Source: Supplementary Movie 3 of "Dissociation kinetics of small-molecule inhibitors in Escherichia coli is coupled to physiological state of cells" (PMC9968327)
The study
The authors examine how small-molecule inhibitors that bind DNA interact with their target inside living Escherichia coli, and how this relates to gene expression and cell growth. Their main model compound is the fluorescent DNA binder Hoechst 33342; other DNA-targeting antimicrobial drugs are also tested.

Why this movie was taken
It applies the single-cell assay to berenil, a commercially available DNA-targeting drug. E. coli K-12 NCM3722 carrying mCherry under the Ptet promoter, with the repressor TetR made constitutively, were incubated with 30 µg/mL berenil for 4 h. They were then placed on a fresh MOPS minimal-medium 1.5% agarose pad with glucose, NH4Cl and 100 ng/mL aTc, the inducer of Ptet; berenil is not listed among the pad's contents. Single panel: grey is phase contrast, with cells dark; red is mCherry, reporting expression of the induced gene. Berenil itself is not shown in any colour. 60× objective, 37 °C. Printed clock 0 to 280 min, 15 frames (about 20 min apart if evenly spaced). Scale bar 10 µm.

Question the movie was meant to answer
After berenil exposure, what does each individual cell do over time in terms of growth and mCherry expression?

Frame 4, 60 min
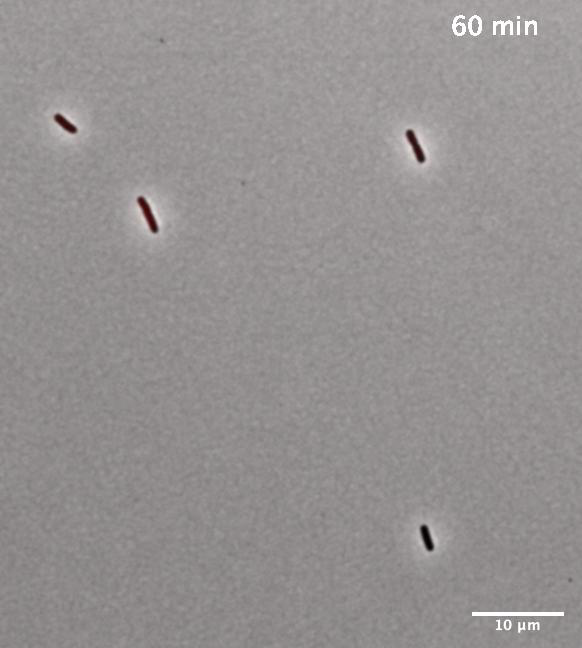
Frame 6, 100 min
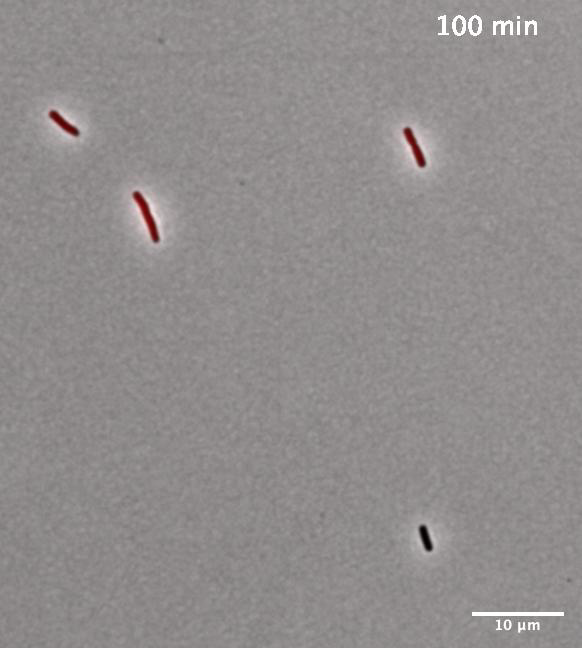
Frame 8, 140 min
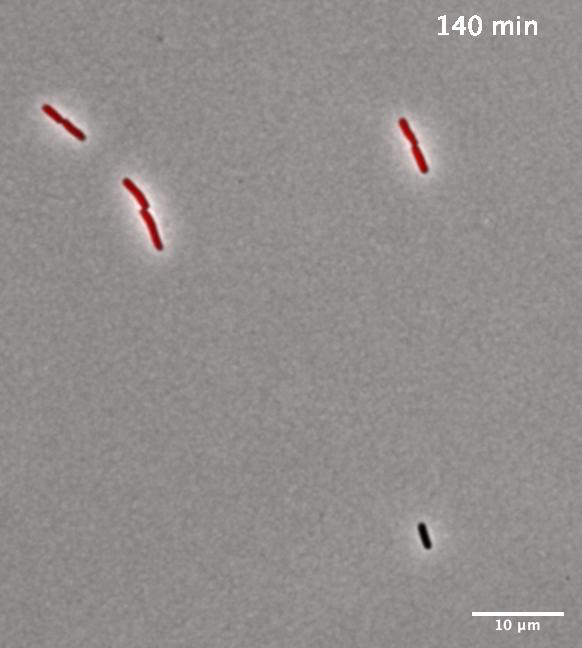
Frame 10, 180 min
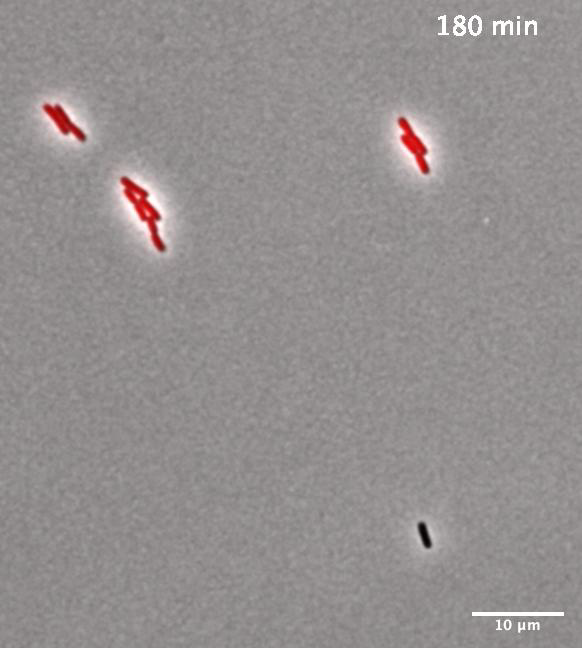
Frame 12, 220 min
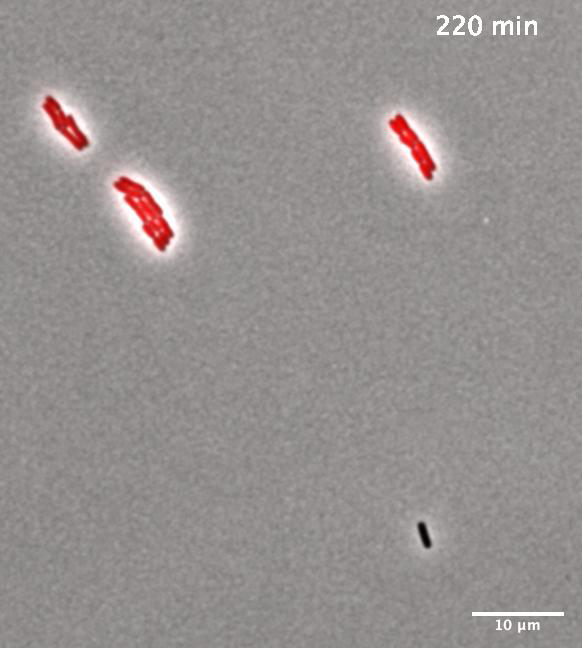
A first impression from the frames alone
First divisions are nearly synchronous despite different starting lengths and early growth. Frames: all three cells are narrowed at 120 min and sharply pinched at 140 min. They start at roughly 2.3-3.5 µm and pinch at roughly 6, 6.5 and nearly 9 µm. The third cell less than doubles in length, whereas each cell of the pair gains about 2.5-fold. Established: unperturbed E. coli usually adds a fairly constant length between divisions, which would separate cells that differ in growth. Inference: division may be timed from a shared event, such as restart of replication or decay of a division inhibitor after drug removal, so that drug release acts as a reset clock.

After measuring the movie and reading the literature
Three recovering cells divide together, begin dividing apart
After a DNA-binding drug was removed, three of three recovering bacteria finished their first division within about 40 minutes of one another, but one began to pinch about 40-80 minutes before the other two, and three cells filmed every 20 minutes cannot tell a shared clock from ordinary size-based timing.

Three of four cells in this field resume growth after berenil exposure. The first reader noticed that these three divide for the first time almost together, despite different starting lengths and growth, and proposed that drug removal resets a common clock. The test that would settle this, many treated and untreated cells with division markers, cannot be run here.

The measurements hold up. Between 0 and 140 min the top-left cell goes from 2.3 to 5.7 µm, the middle cell from 3.2 to 8.6 µm and the top-right cell from 3.4 to 6.4 µm, whatever the threshold. The middle cell separates between 120 and 140 min, the other two by 160. The true spread lies between 0 and 40 min.

What the stills hid is when division began. I measured the dip in phase density at mid-cell; the non-growing cell, as control, stays at 0.99-1.00. The top-right cell is slightly notched at 40 min and plainly at 60 min (0.79), and mCherry shows the same notch. The middle cell is first notched at 100 min and the top-left at 120. One of three thus starts 40-80 min early; only completion is close. Second divisions are not aligned either: about 180 min in the middle family, 200-220 in the others. This weighs against a clock that triggers division as a whole.

It does not prove size control. One fixed added length fits all three finishing windows only between 3.84 and 4.22 µm; a fixed final length fits none; and a common finishing time, at about 140 min with strict windows, also remains possible. The netropsin cell added only 2.8 µm, outside that range, and divided at about 300-320 min, so it matches neither a shared time nor this shared increment, though its drug differs. The claim that size control would have separated these cells is therefore wrong, but size control is not demonstrated.

One part of the idea may survive. No cell divides before 120 min, late for cells of random age in a simple model. Cells in the last stage before division can finish during a DNA block, so treatment may have left most cells nearly newborn. That is inference, and the top-right cell, long and first to pinch, does not fit.

The paper uses the movie to show two subpopulations; none of its three figures nor its supplement shows berenil division timing. The nearest paper opened explains first division after starvation by FtsZ. Three cells make this a weak lead: an ordinary recovery, with one slowly pinching cell.

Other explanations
1. Drug-release reset clock acting on division as a whole, about 10 %. For: finishing windows can meet near 140 min; no division before 120 min. Against: notch onset 40-80 min apart (1 of 3 early); second divisions not aligned; netropsin cell at about 300-320 min (other drug and dose, so weak).
2. Partial alignment because cells finished pending divisions in the 4 h exposure and began nearly newborn, about 40 % as a contributor, compatible with the best explanation. For: small starting cells, none divides early. Against: C was longest and pinched first, so at least 1 of 3 was not newborn-like. Untested: no movie of the exposure.
3. Late shared brake on finishing constriction, about 8 %. For: C's notch changes little from 60 to 120 min and completes close to A and B; the netropsin cell pinches slowly (0.85 at 220 min, separated about 300-320). Against: A and B show no stall (2 of 3); C grew slowest at 60-80 min (0.19 per h), so slow growth may explain it.
4. Artefact, under 5 %: D is flat, mCherry agrees, thresholds agree. Frame 1 is darker (median 133 against about 146).

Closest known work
Nearest opened: PMC6217170 (passages). First division of starved E. coli given glucose pulses is predicted by FtsZ synthesis and degradation; only cells already holding doubled DNA divide. Same: first division after arrest, cell-cycle stage matters. Differs: starvation, not release from a DNA binder.
PMC8555983 (passages): division set by the slower of replication and an inter-division process; untreated cells show constant added length. Differs: steady growth.
PMC7376268 (passages): blocking DNA synthesis first lets late-stage cells finish dividing, giving shorter cells. Differs: thymine starvation, fixed cells.
Abstract only: PMC4373376 (synchronising E. coli), PMC5061873 (FtsZ-deprived filaments resume dividing), PMC6414640 (ofloxacin persisters filament).
Left as new: only that three berenil-treated cells were filmed at first division; no paper found on berenil and E. coli division timing (one search).

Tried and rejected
My own first argument, that an added length near 3.2 µm explains the times, failed: it predicts B at 110 min, before the 120-min frame in which B is undivided; 3.84-4.22 µm is needed. The likeness of the netropsin cell's added length to A and C at 140 min is withdrawn as support, since 2.8 µm lies outside that range. Fixed final length rejected (no common value). A cubic midline gave spurious end widths and was replaced by a quadratic one at three thresholds plus mCherry. Colony segmentation after 220 min breaks up under the halo and was not used.

